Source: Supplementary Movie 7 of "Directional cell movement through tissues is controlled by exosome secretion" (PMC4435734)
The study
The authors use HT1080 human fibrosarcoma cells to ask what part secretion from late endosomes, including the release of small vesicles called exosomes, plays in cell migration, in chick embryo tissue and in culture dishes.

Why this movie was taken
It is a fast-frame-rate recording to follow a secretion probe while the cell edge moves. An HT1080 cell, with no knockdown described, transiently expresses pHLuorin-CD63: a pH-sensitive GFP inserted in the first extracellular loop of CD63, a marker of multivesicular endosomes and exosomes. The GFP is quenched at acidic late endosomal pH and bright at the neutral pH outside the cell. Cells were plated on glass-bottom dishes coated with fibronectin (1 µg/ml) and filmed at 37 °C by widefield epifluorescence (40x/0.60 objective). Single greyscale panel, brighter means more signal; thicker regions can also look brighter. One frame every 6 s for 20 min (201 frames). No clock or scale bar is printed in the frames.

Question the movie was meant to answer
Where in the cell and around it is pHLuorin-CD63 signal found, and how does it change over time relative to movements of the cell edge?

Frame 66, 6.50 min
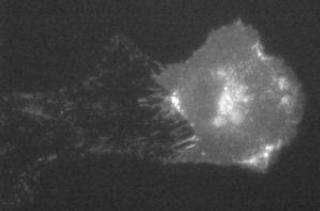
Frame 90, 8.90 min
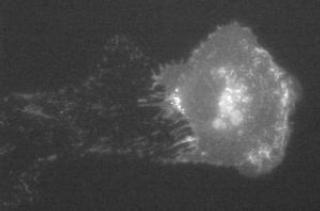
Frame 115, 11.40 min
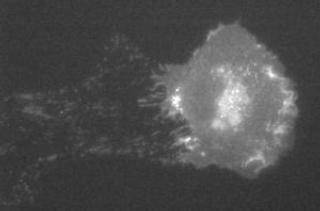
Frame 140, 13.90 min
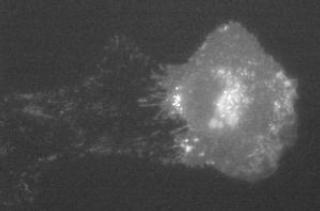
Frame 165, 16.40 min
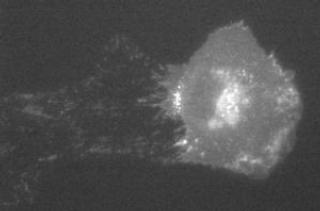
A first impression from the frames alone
A retraction-fibre bundle appears to merge, collapse and become a small set of long-lived CD63 puncta. Seen: two or three parallel CD63-rich fibres look separate early on. By about 9-10 min they look like one brighter strand, at 10.8-12 min a clump, at about 13 min a small ring, and from about 13.7 min several discrete puncta. These puncta then roughly keep their arrangement to 20 min while the nearby edge changes. The earlier notes treated the ring alone; the whole sequence looks like conversion of fibre membrane into stable bodies. Known: cells can reabsorb retraction fibres, vesicular bodies can form on fibres, and HT1080 cells can take exosomes back up. Inference: this may be a local route by which rear membrane or trapped exosomes are recovered or left as spots under the cell. Persistent brightness means that, if internalised, the bodies had not become strongly acidic.

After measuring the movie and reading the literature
Cell's trailing edge briefly churns around anchored fibres
In one moving cancer cell, a small patch at the back became about as restless as a typical stretch of its front for several minutes and then settled; the main bright fibre there was never lost, while a neighbouring fibre faded and left a rounder spot at its base.

The limits come first: this is one event in one cell, with one probe and no membrane, actin or adhesion marker. What moved can be measured; why it moved cannot.

The back of this HT1080 cell is tied to its trail by CD63-bright fibres. The first reader saw a lower group merge, collapse, form a ring and become lasting puncta. The sequence of shapes is real and is not drift, focus or splicing, because the trail in the same field is unchanged.

The whole bundle was not converted. The main fibre's shaft is found in 200 of 201 frames, against a trail control that falls below threshold in 195 of 201, although its far tip fades. One of four final spots is a round spot from the first frame; two more sit at the fibres' bases; the age of the fourth is unsettled. Excess brightness rises fourfold and returns to its starting level.

For the smaller fibre the first reader may be partly right. Its shaft is largely lost after about 8.5 min, and its base, elongated before, is rounder afterwards. It fades in place; no sideways merging was found.

The larger change is in the behaviour of the margin. From about 8 to 16 min, fluctuation doubles in a patch about 8 um wide, from 0.05 to 0.10, then returns. This equals the median front tile but is below the most active front tiles. Only 2 of 9 tile rows along the rear show it. Bright arcs sweep sideways between the fibres, and the edge just above the site creeps back about 3.5 um at two of three thresholds. The edge at the site itself could not be tracked.

I read this as transient rear re-protrusion with ruffling around anchored fibres, at about 0.6. The main rival, about 0.25 and not exclusive, is that the lower fibre let go, waved, looped and recoiled into its base. Closure of a membrane cup is possible, but the ring score peaks higher at other times and does not establish a distinct cup. A secretion burst is not excluded. The probe stays bright in early endosomes, so lasting brightness does not place a spot inside or outside.

The source uses this movie for the front edge and marks only the upper rear bundle in Fig. 6c. The nearest opened paper, PMC7190671, reports that retraction fibres rearrange CD63 deposits at the rear, and that deposits are engulfed. What remains is the timed local burst, in one cell: a modest case of a known kind.

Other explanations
1. The lower fibre detaches, its slack membrane waves, loops (the ring) and recoils into a spot at its base: about 0.25, and it could occur together with ruffling. For: lower shaft lost, base rounder afterwards, sideways-moving arcs. Against: base returns at nearly its old place, no free end was tracked, total bright signal doubles rather than being conserved (85 to 172, then 92). This is the surviving part of the first reader's conversion idea.
2. Conversion of the whole bundle into stable bodies: <0.05. Main shaft in 200 of 201 frames, 1 of 4 spots round from frame 1, brightening transient.
3. Macropinocytic-type closure of a cup, leaving one body: about 0.12 as an add-on. For: ring by eye, then a brighter spot. Against: the ring score is not specific, no inward-moving vesicle was seen by eye (not tracked).
4. Local exosome secretion burst: about 0.1. For: fourfold pHluorin rise. Step-like fusion flashes were not tested for; a single-colour probe cannot exclude it.
5. Focus, drift, bleaching or splicing: <0.03.
6. Migrasomes: <0.03; spots lie at or inside the margin.

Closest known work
Nearest opened: PMC7190671 (passages), same lab, improved probe, HT1080: deposits 85% immotile, 'reorganization of the deposits at the rear of the cell by retraction fibers', and macropinocytosis-like engulfment of deposits. Same: stationary spots, rear reorganisation, possible uptake. Left as new: a timed, localised fluctuation burst around rear fibres, in one cell. PMC4435734 (source, passages): front ruffles and rear fluorescence, no rear episode. PMC7380942 (passages): GTPase waves reaching the rear give transient oscillations; different cells and readout, followed by retraction. PMC4167701 (passages): lamellipodium cycling over filopodial adhesions, at the front, integrin marker. PMC9950420 and PMC5481797: search abstracts only, migrasome swelling on fibres and ring-shaped dorsal ruffles.

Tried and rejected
Tests the claim needs and could not have: membrane/actin/adhesion marker, surface quench or acid wash, pH-insensitive CD63, a second 6-s cell. Tests run: drift/focus/duplicates (clean); lateral merging (not found); signal conservation (not conserved); shaft persistence with control (passes, far tip fades); spot age and roundness with blanks (only 1 of 4 clearly old and round, so my earlier wording that most puncta were older was too strong); matched-tile and brightness-normalised activity (matches front median, so my earlier 'exceeding the leading edge' is withdrawn); edge reversal at 3 thresholds (partly holds); edge at the site (failed); ring score (not specific); periodicity (uninformative, same in cell body).

